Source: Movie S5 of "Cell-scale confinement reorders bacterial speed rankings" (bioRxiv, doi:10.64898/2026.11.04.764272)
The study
The authors put bacteria of eight species into PDMS microchannels 0.80–3.00 µm wide and 2 µm high, compare how they move there and in open chambers, and image the flagella of two host symbionts directly.

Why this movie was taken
It shows the flagella of one of these symbionts, the squid symbiont Vibrio fischeri (ATCC 7744), inside a 1.25-µm-wide channel, in SWT medium with 0.4% methylcellulose, at 24 °C. The lipophilic membrane dye FM 4-64 stains both the cell body and the sheathed polar flagella. TIRF microscopy, which shows mainly what lies close to the coverslip; one frame every 5 ms, 0.7 s in total, played 10 times slower than real time. Colour is fluorescence intensity (pseudo-colour), not separate markers. Dashed lines mark the channel walls. The recording is of a single cell, shown first in a single panel, then again as two stacked panels covering different parts of the same recording. Printed mode labels and drawn schematic cells are the authors' annotations. Clock in ms; scale bar 2 µm.

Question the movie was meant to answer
How are the flagella arranged relative to the cell body while a cell moves through a narrow channel, and does the arrangement change?

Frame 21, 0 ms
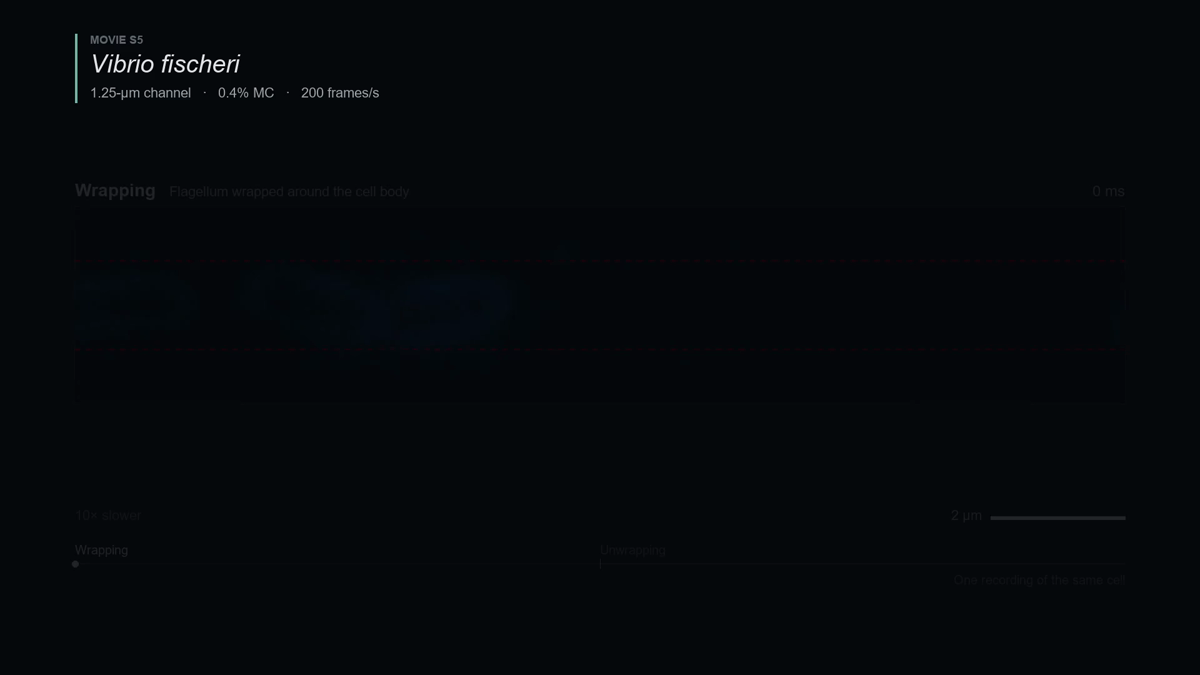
*Vibrio fischeri* swims with a tuft of flagella at one pole, each driven by a rotary motor, which is sodium-powered in *Vibrio* (PMC6814793). Each filament is covered by a sheath continuous with the outer membrane, so FM 4-64 reports both the flagella and the cell envelope. Normally the tuft trails and pushes the cell. When the motors reverse, it can pull from the front or, as seen in *Pseudomonas putida* and reported for this symbiont, coil around the body, so that the cell advances like a screw with its flagellated pole leading. Such a mode could matter in tight passages like the ducts of the squid's light organ (PMC6814793). The channel imposes similar confinement, methylcellulose adds viscous drag, and 5 ms sampling should catch changes in flagellar arrangement.

At the start, several stained envelopes nearly span the channel, leaving little fluid between cell and wall. The brightest outline, about 4 µm long, narrows at its middle; it may be a cell close to division or two cells touching, and another, dimmer body lies behind it. A very faint stained edge also sits at the far end of the open channel and may be another cell. The authors label this state wrapped, but no filament can be resolved on any of these envelopes, and which cell the label refers to cannot be told yet.

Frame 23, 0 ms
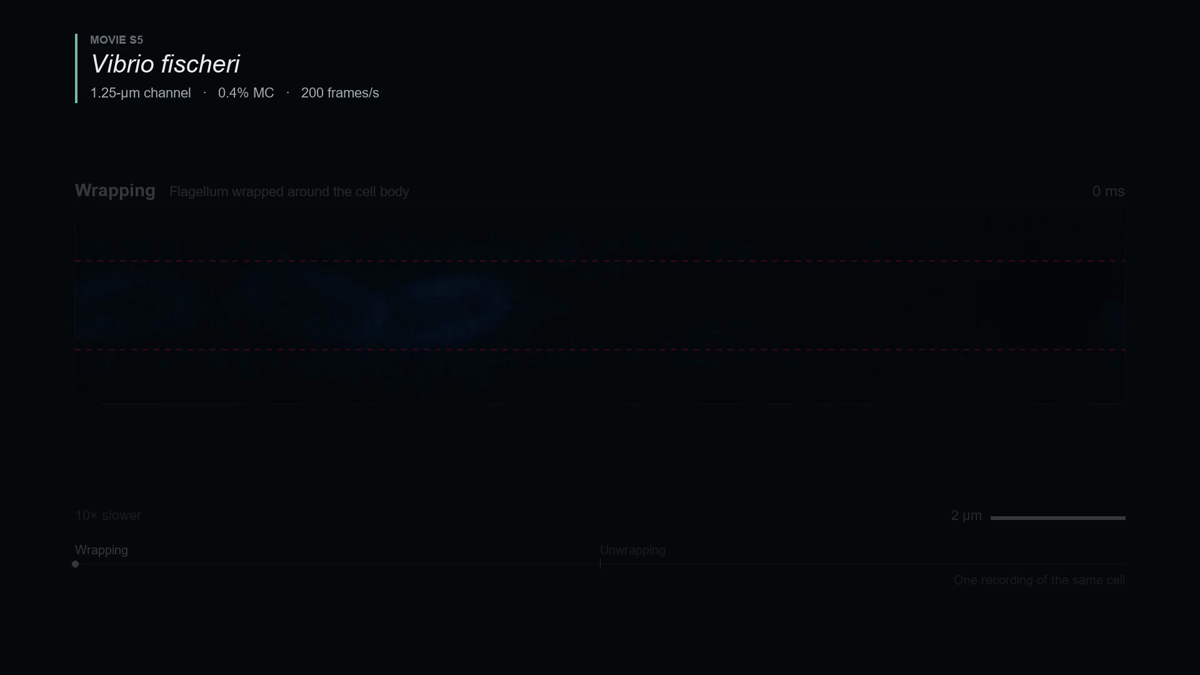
No cell has moved: the clock still reads 0 ms and every envelope keeps its place, so the brighter picture is the movie fading in, not more dye uptake or an approach to the coverslip. Nothing can yet be said about motor rotation or swimming.

The clearer view does refine the anatomy. FM 4-64 outlines each half of the longer body as a bright rim around a darker interior, as expected for a dye held in the envelope and excluded from the cytoplasm. The signal slants obliquely through the narrow middle between the halves, as a division septum or two touching poles would; no separate filament is needed to explain it.

The faint stained edge at the far end of the open channel is now more distinct, and fits the pole of another cell lying partly outside the imaged stretch. It could as well be the labelled wrapped cell as the bodies in full view. A still image cannot say: a swimming cell should enter the channel, and flagella turning around its body should move bright bands along it within a few frames.

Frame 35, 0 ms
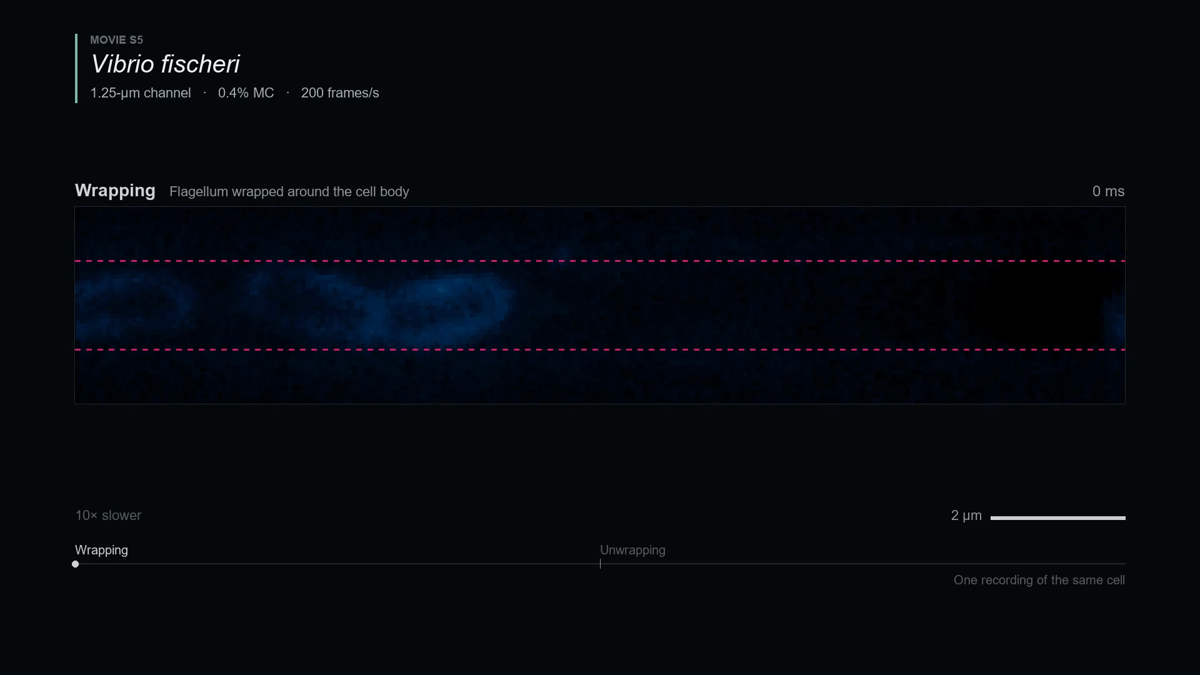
No bacterium has moved: the clock is still at 0 ms and every envelope keeps its place, so the brighter FM 4-64 signal is again the fade-in and says nothing about motors, wrapping or swimming.

The held pose does add a little to the question of one cell or two. Each half of the longer body is about 2 µm long, a typical length for a whole *V. fischeri* cell, and the halves tilt in opposite directions to meet at a shallow angle. That fits a late-dividing cell bending at its constriction, or two cells touching end to end, and nothing in it requires a wrapped flagellum. The half facing the open channel is stained more strongly, perhaps because its membrane lies closer to the coverslip or because illumination is stronger toward the middle of the imaged stretch.

At the far end of the channel the stained edge has the width of a cell pole and does not reach either wall. It is probably a second cell about to enter the imaged stretch, though one held frame cannot show whether it swims.

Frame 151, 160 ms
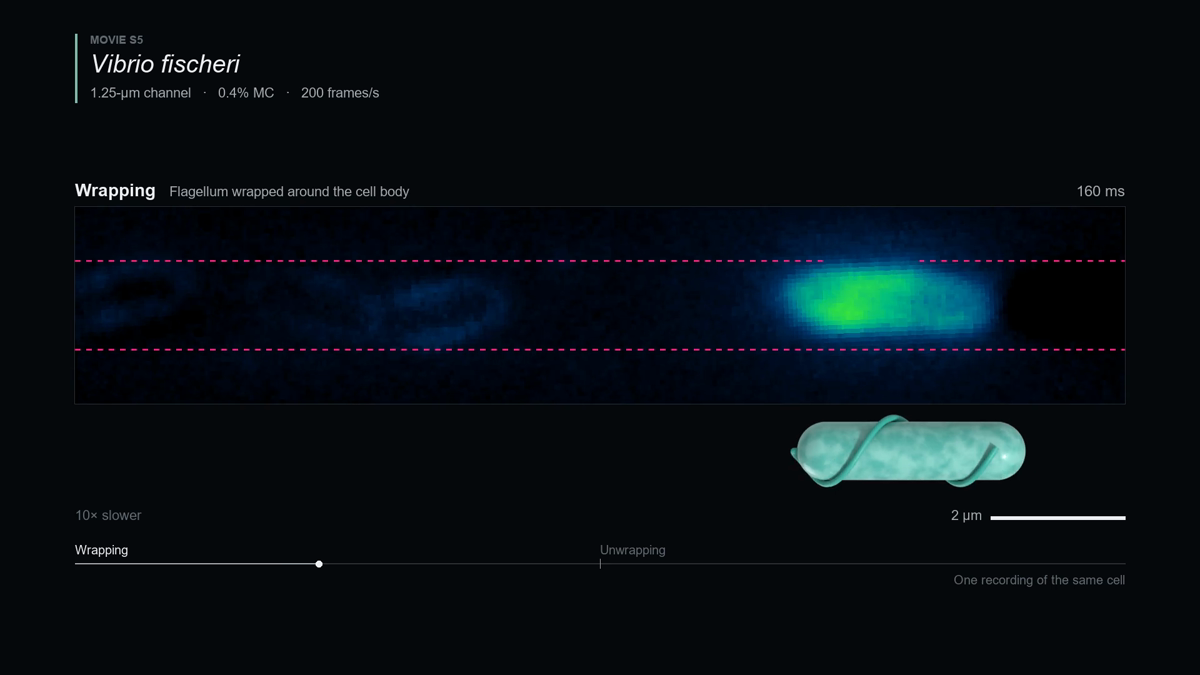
A swimming *V. fischeri* cell, about 3 µm long, enters from the far end and advances roughly 4.7 µm toward the stationary bodies in 160 ms, about 30 µm/s without an obvious pause. Those bodies never move and are bystanders; their unchanging midline signal offers no evidence of a rotating wrap.

The swimmer's FM 4-64 signal is uneven: by 95 ms an oblique band crosses its leading half, and the pattern changes as the cell advances. The body sags toward the same wall at about 100, 125 and 150 ms, and between these poses the bend and brighter patches pass from the leading half toward the rear. With no filament visible ahead or behind, this fits sheathed flagella coiled and turning around the body, as the authors label it, with roll of the body contributing. Rotation in the thin gap beside the wall probably drives the cell like a screw, flagellated pole first, although the drawing, not the fluorescence, places that pole. Individual filaments remain unresolved.

The swimmer's brightening probably reflects stronger illumination toward the middle of the imaged stretch or a closer approach to the coverslip, not added membrane; the bystanders' dimming suggests bleaching.

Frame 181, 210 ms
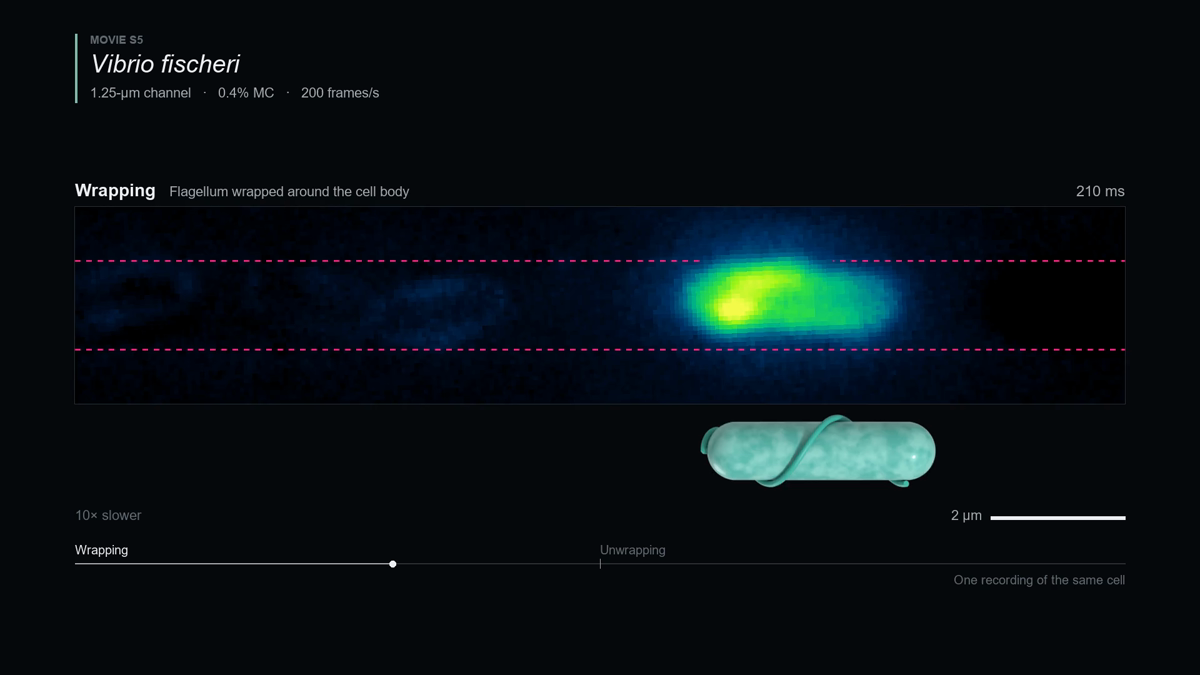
The *V. fischeri* cell keeps swimming in the same direction at almost unchanged speed, covering about 1.4 µm in 50 ms (near 29 µm/s) with no stop or reversal, so its flagellar arrangement has probably not switched. Rotation shows indirectly. The body sags toward the same wall at about 175 and 200 ms and arches the other way at about 170 and 195 ms, and after each turn of this cycle the bend and the strongest FM 4-64 signal pass from the leading half toward the rear.

A pattern that keeps travelling rearward is what a helical tuft turning around the body should give when it drives the cell pole first. A simple arc-shaped body rolling on its axis would only swing its middle against its ends. The strongest band also changes its slant, running one way at 170 ms, the opposite way at 175 and 200 ms, and back by 210 ms. A helix of fixed handedness seen from one side should keep its slant, so these flips are better explained by the bent body rolling as it counter-rotates. No filament extends ahead or behind, which still favours wrapping.

The leading half brightens most, perhaps because flagella are concentrated there, or because it sits closer to the coverslip or reaches more strongly lit channel first.

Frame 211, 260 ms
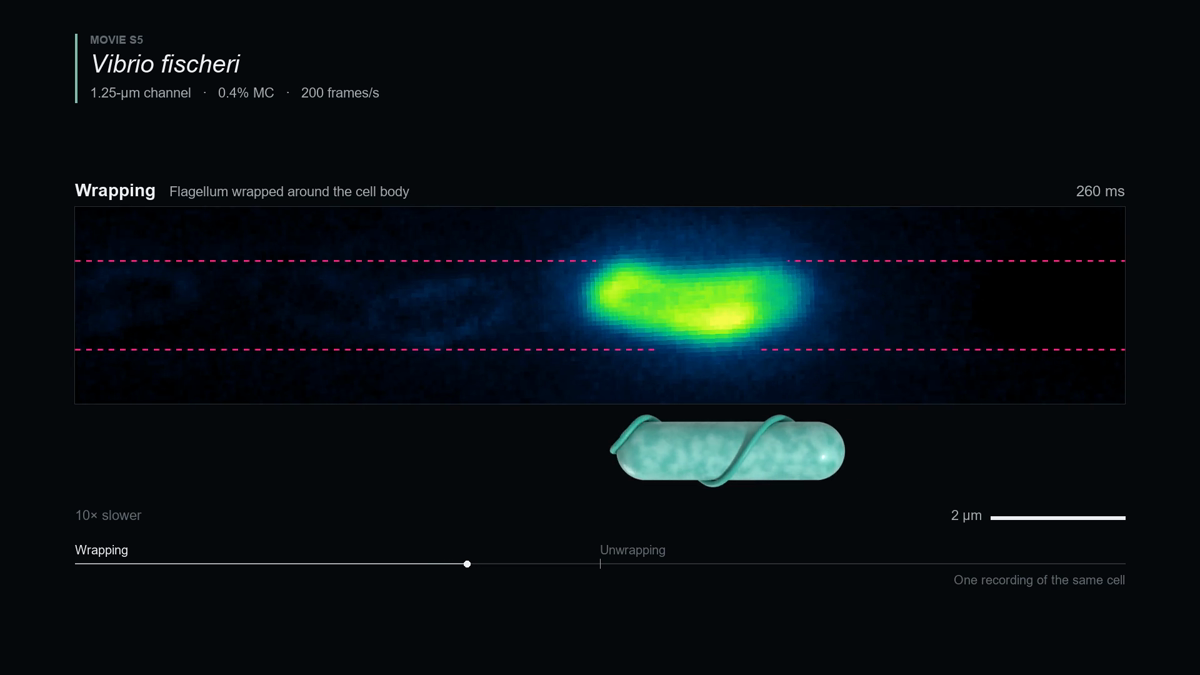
The *V. fischeri* cell keeps swimming toward the bystanders, advancing about 1.4 µm in 50 ms (near 28 µm/s) in fairly even steps, so its motors probably neither paused nor changed their direction of rotation. Its leading pole is now only about 1 µm from the nearest bystander, which has not moved.

The body sags toward the same wall at 230 and 255–260 ms and arches toward the other at 240 ms, continuing a cycle of about 25 ms, or shorter if turns are missed, as expected of a bent cell rolling against its flagella.

FM 4-64 shows more than roll. At 250 ms the strongest signal lies in the leading half beside one wall; at 255 ms it is at mid-body and by 260 ms in the rear half, beside the same wall. A band that travels more than 1 µm rearward along the body in 10 ms fits a helical tuft turning around it and reaching past mid-cell, though the bent envelope lying closer to the coverslip in places could add to it. At 260 ms a second bright patch, about 1.6 µm ahead, already sits near the leading pole by the opposite wall. No filament projects from either pole, so nothing indicates unwrapping.

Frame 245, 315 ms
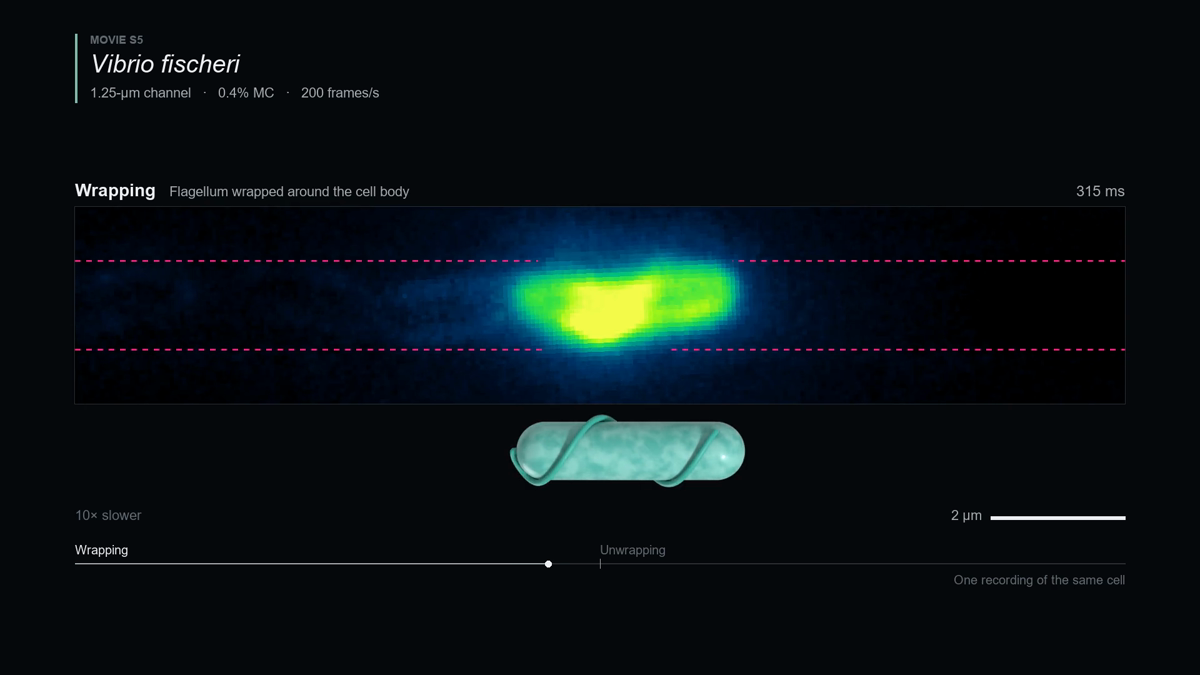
The *V. fischeri* cell slows as it closes on the bystander in its path. It advances about 1.1 µm in 55 ms, at roughly 26 µm/s until 290 ms and then less than half that, with no reversal. By 315 ms its leading pole has reached the edge of the unmoved bystander. Contact and fluid squeezed between the cells probably resist it, but the rotation seems to slow as well: until about 290 ms bright patches pass rearward along the body every 25 ms or so, whereas after 295 ms the pattern shifts more slowly and by 315 ms it hardly changes between frames. Slowing motors therefore cannot be excluded as cause or consequence.

FM 4-64 gives the clearest sign of wrapping so far. At 295 and 305 ms two oblique bands of the same slant, 1.6–1.8 µm apart, lie in the front and rear halves, as expected from successive turns of a helical tuft extending along most of the body. In TIRF a helix seen from one side should keep its slant.

By 315 ms the signal concentrates in the leading half, where flagella may have bunched or the body pressed closer to the coverslip. No filament extends free, so unwrapping is not yet visible.

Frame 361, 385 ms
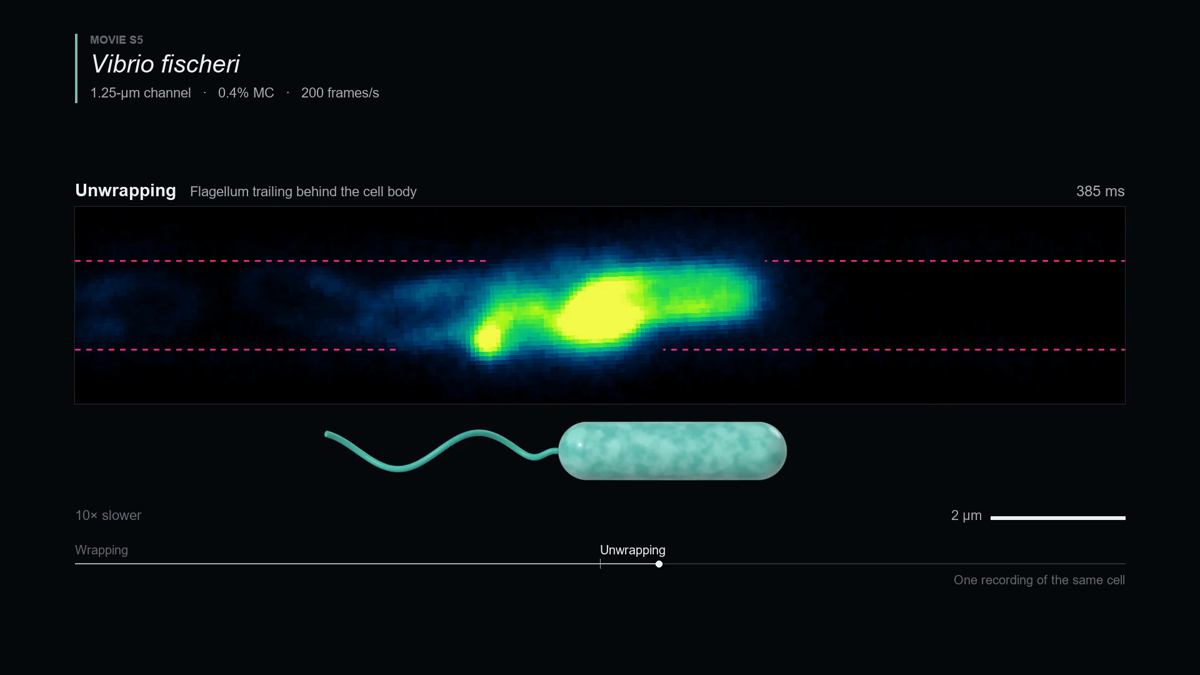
The *V. fischeri* cell stops, its rotation nearly stops with it, and then its flagella come off the body: this is the switch from wrapped to trailing. Advance ends by about 320 ms against the bystander. From about 310 to 335 ms the body holds one sagging pose and its FM 4-64 bands stay put, longer than one whole cycle of its earlier rolling, so the motors had probably stopped, been stalled by the load, or slowed greatly. From about 340 ms a faint patch spreads from the leading pole along one wall. By 385 ms it has become a narrow, kinked, strongly stained process about 1.3 µm long, while the body has retreated only about 0.3 µm. FM 4-64 thus supports the drawing: the flagellated pole led and has become the rear.

The motors have probably reversed, so the tuft unwinds and starts to push. In *P. putida* this same transition starts with a change in rotation direction, which opens a loop near the flagellar base (PMC5711944); emergence at the pole fits that. Contact could have triggered it. The bright oblique patch in the adjoining half-body could be flagella still wrapped, or envelope near the coverslip. Brightening at 350 ms occurs with the clock stopped, so it is rescaled contrast, not dye accumulation.

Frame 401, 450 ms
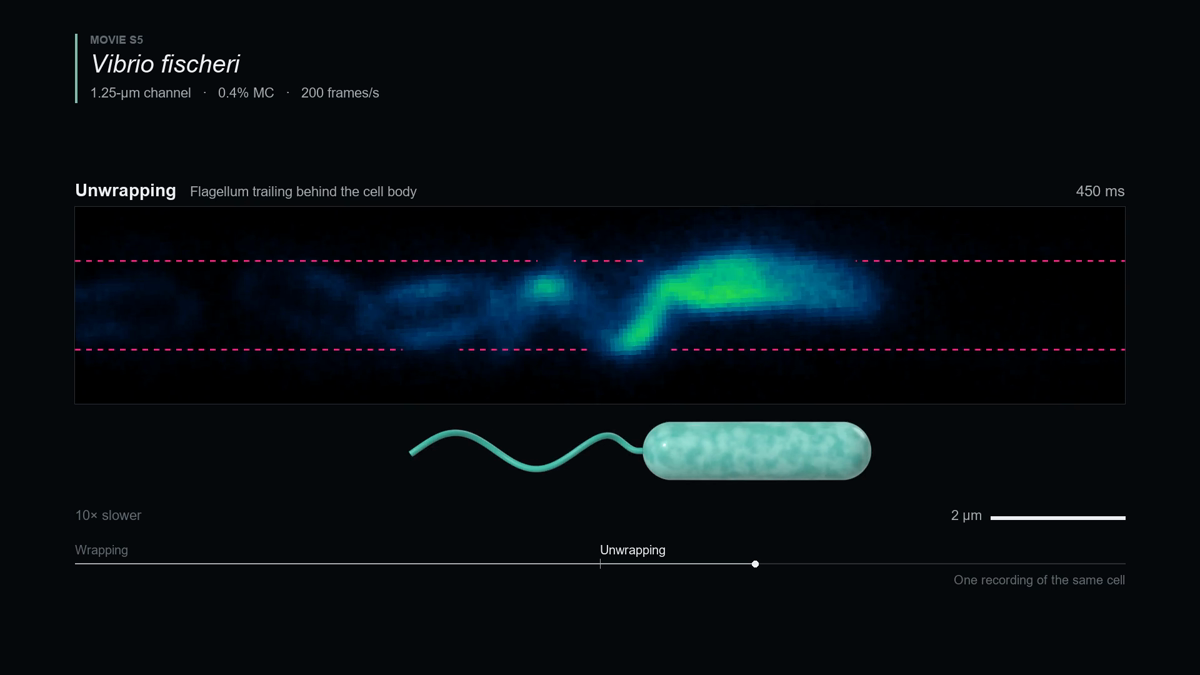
The *V. fischeri* cell is now swimming with its flagella behind it: the slow backing-away has become steady propulsion away from the bystanders. It covers about 1.5 µm in 65 ms, slowly until about 400 ms and then at up to about 30 µm/s, close to its earlier wrapped speed, so the channel does not prevent pushing by a trailing tuft.

The kinked process lengthens into a wave at least 2.3 µm long, with crests about 1.7 µm apart that reach nearly from wall to wall. FM 4-64 therefore shows a helical tuft rather than a stretched cell pole. Its bends travel away from the body: the one that touches the wall beside the flagellated pole at 405 ms has moved about 1 µm rearward by 420 ms, as a new one forms at the pole. That is the direction a rotating helix must send its turns in order to push. New bends appear first about every 20–25 ms and then about every 15 ms, so the tuft seems to speed up as the cell does, unless whole turns are missed between frames.

The oblique patch in the rear half-body becomes more diffuse by 430–450 ms, so the remaining wrapped turns have probably come off. The leading half dims most, perhaps as it lifts from the coverslip or moves into weaker illumination; bleaching may add.

